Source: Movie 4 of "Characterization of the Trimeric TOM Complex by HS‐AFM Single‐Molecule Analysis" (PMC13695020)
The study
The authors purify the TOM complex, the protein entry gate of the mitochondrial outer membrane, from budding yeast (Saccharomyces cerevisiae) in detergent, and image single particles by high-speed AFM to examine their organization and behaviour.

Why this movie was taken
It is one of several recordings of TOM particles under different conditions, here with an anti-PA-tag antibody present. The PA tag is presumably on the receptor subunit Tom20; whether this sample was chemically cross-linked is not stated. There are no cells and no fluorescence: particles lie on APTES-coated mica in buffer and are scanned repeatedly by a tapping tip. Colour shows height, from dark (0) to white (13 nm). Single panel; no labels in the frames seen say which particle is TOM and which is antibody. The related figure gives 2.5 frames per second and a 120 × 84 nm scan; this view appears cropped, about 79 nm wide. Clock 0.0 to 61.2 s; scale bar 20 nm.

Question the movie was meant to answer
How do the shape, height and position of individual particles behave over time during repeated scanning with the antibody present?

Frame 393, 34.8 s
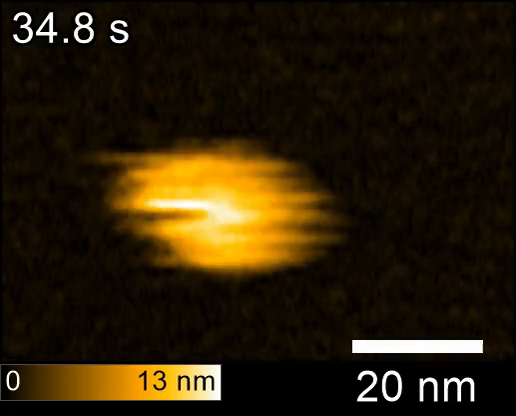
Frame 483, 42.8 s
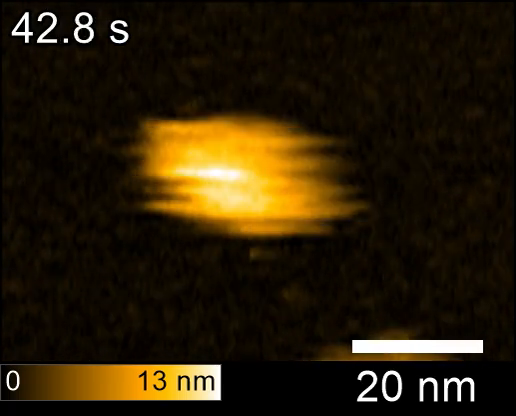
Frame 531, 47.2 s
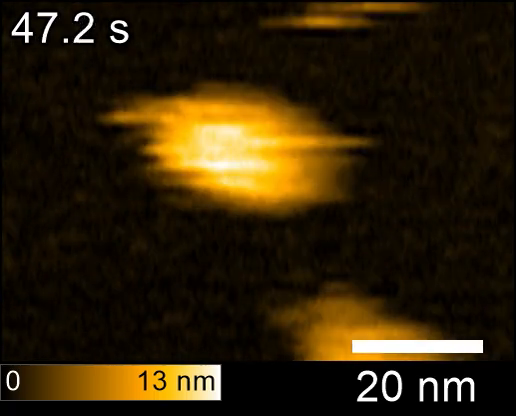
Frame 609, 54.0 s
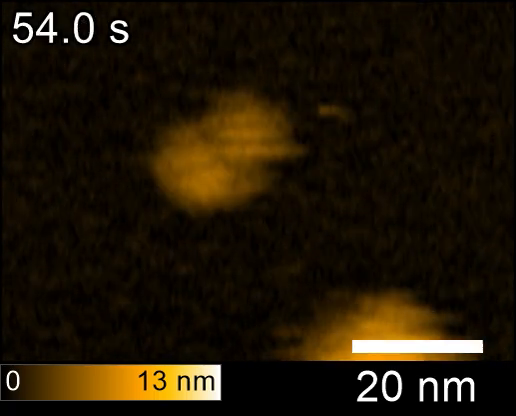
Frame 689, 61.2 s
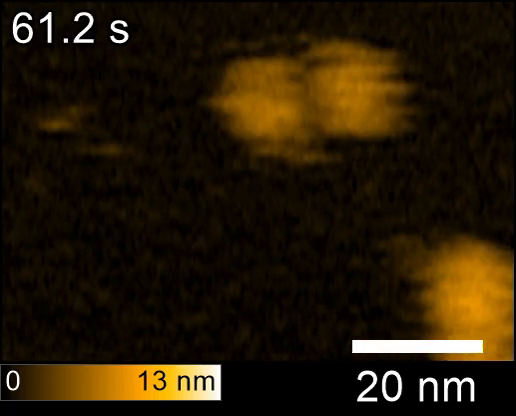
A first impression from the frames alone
The restless summit disappears with the protein that leaves, exposing a quiet, low two-lobed base. Seen: up to 50.4-51.2 s the particle is near 13 nm high, with a summit that changes from scan to scan and streaked edges. At 52.0 s a strip lies clear of its far side. By 54.0 s a remnant about 5 nm high and about a quarter of the earlier volume remains, and its top is even, with no saturated strips or notches to 61.2 s. Inference: the particle was probably a low base carrying a tall, loosely held cap, and the cap made most of the fluctuations. This separates 'mobile cap' from 'the whole complex is flexible', a distinction the background does not draw. The main alternative is that tip tracking fails only on tall, steep bodies, so quietness may simply follow from low height.

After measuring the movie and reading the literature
A tall protein particle splits, leaving calmer lobes
In one break-up event in one movie, a tall particle in a TOM sample split under the scanning tip and left a two-lobed piece half as high that flickers less in height, but about as much relative to its height, and whose lobes still move, so the movie cannot tell whether a loose cap caused the flicker.

The test that would settle this could not be run. The movie has no rigid object 13 nm high, no feedback error channel and no force series. The nearest available test, roughness at matched local height and slope, came out against the explanation I favour.

TOM is the protein entry gate of the mitochondrial outer membrane. In this movie, with an antibody present, one tall particle breaks up under the scanning tip. The first reader proposed that a restless cap left and exposed a quiet two-lobed base.

The break-up is real, and is one event. Height falls from about 12 nm to 5-6 nm and volume to about one third of the value just before. It takes four scans; at 52.4 s two pieces lie side by side, 7.3 and 6.3 nm high. Absolute roughness also falls: 2.5-2.9 times line to line at the same local height, and 1.6-2.2 times scan to scan in the best-sampled matched slope class.

'Quiet' is only partly right. Divided by height, summit roughness is similar: tall/remnant 0.86 (0.76-0.97) early and 1.15 (1.00-1.32) late. Edge jitter, about 0.8 nm, lies within the tall particle's 0.65-1.1 nm. The remnant turns and its lobes mostly spread from 6.5-10.8 to 10-14 nm. It is lower, not still.

A simple cap on a base is doubtful. About half the lost volume lies beside the remnant, including the largest loss, although this assumes that the remnant kept its place.

The controls are weak and mixed. In Movie 3, TOM alone, the tallest particle is rougher than the lowest in 6 of 6 height bins, but a middle-height one in only 3 of 6. A second body in the main movie had low roughness at 30.8-33.2 s while the first stayed restless, which speaks against a change of imaging conditions. But that body is cut by the frame and its roughness later rises again, and background scatter is somewhat lower after 53 s.

The source paper already reports the event: Movie 4 and Figure S2B as trimer giving dimer and monomer, caused by tapping, with a stable dimer and loose third unit. I found no flicker analysis in the parts read. Figure S2B could not be opened, so whether it marks this remnant as dimer or antibody is unknown.

Verdict: the event is in the source paper. The drop in absolute flicker is seen once. Lower overall height is the more likely reason (about 55%), a loose cap less so (about 20%), and this movie cannot decide.

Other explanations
1. Mobile cap on a low base (the reader's reading), about 20%. For: excess smoothness at matched height and slope; 93% of the remnant footprint lies inside the tall footprint, and mean height there falls from 7.6 to 3.6 nm; late relative roughness 1.15 (1.00-1.32). Against: half the loss is beside the remnant, early relative roughness does not fall, and the remnant keeps moving.
2. Change of imaging conditions or tip, about 10%. For: background scatter is 0.12-0.18 nm in the blocks from 36 to 53 s and 0.04-0.14 after; debris could alter a tip. Against: the second body had low roughness (0.23-0.26 nm) at 30.8-33.2 s while the first stayed at 0.83-0.91. That control is weak: the body is cut by the frame, and later gives 0.35-0.51 and 0.82 before settling at 0.28-0.41 after 53 s.
3. A mixture of these, about 15%.
Separately, on identity: the remnant could be antibody rather than TOM, about 10-15%. For: two flexible lobes about 5.5 nm high, antibody in the sample. Against: the paper reports no antibody on APTES-mica without TOM and describes Movie 4 as trimer giving dimer and monomer. Untested.

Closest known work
Nearest, opened: PMC13695020 (the source). Same: the break-up, attributed to tapping, and the stable-dimer, loose-third-unit model. Different: no flicker measurement found. What is left as new is only the roughness comparison in one event.
Opened in part: PMC6697678 (HS-AFM of IgG1), no height usable for the antibody rival in the passages returned; PMC4348644, no match to the words searched.
Not opened, abstracts only: PMC9114391 (TOM core complex diffusion and channel state in membranes), PMC7496922 (tip can disrupt binding in HS-AFM, DNA origami), PMC11821051 (steep samples create artefacts in dynamic AFM).

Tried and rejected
- Peak-height scatter: summit clipped at 13 nm.
- First colour-bar table: contaminated by printed text, rebuilt.
- First registration script failed and was redone.
- Roughness across all other movies: scan rates and line spacings differ; only Movie 3 was redone, at 2.5 nm against 2.4 nm lines.
- Abrupt onset of flicker at the volume fall near 23 s: late/early only 1.18, weak.
- Heights of 11-13 nm: colour scale compressed, not used.
- Second body at 36-50 s: mostly outside the frame; one block gives 2.43 nm, not usable.
- Corrected on checking: the first version said the second body fell to about 0.25 nm (it did not stay there), that background was similar either side of 52 s (it is somewhat lower after), that the departing piece is no taller than the remnant (6.3 against 5.1-6.2 nm, slightly taller), and called the cap reading not supported (the test that could decide it is missing).

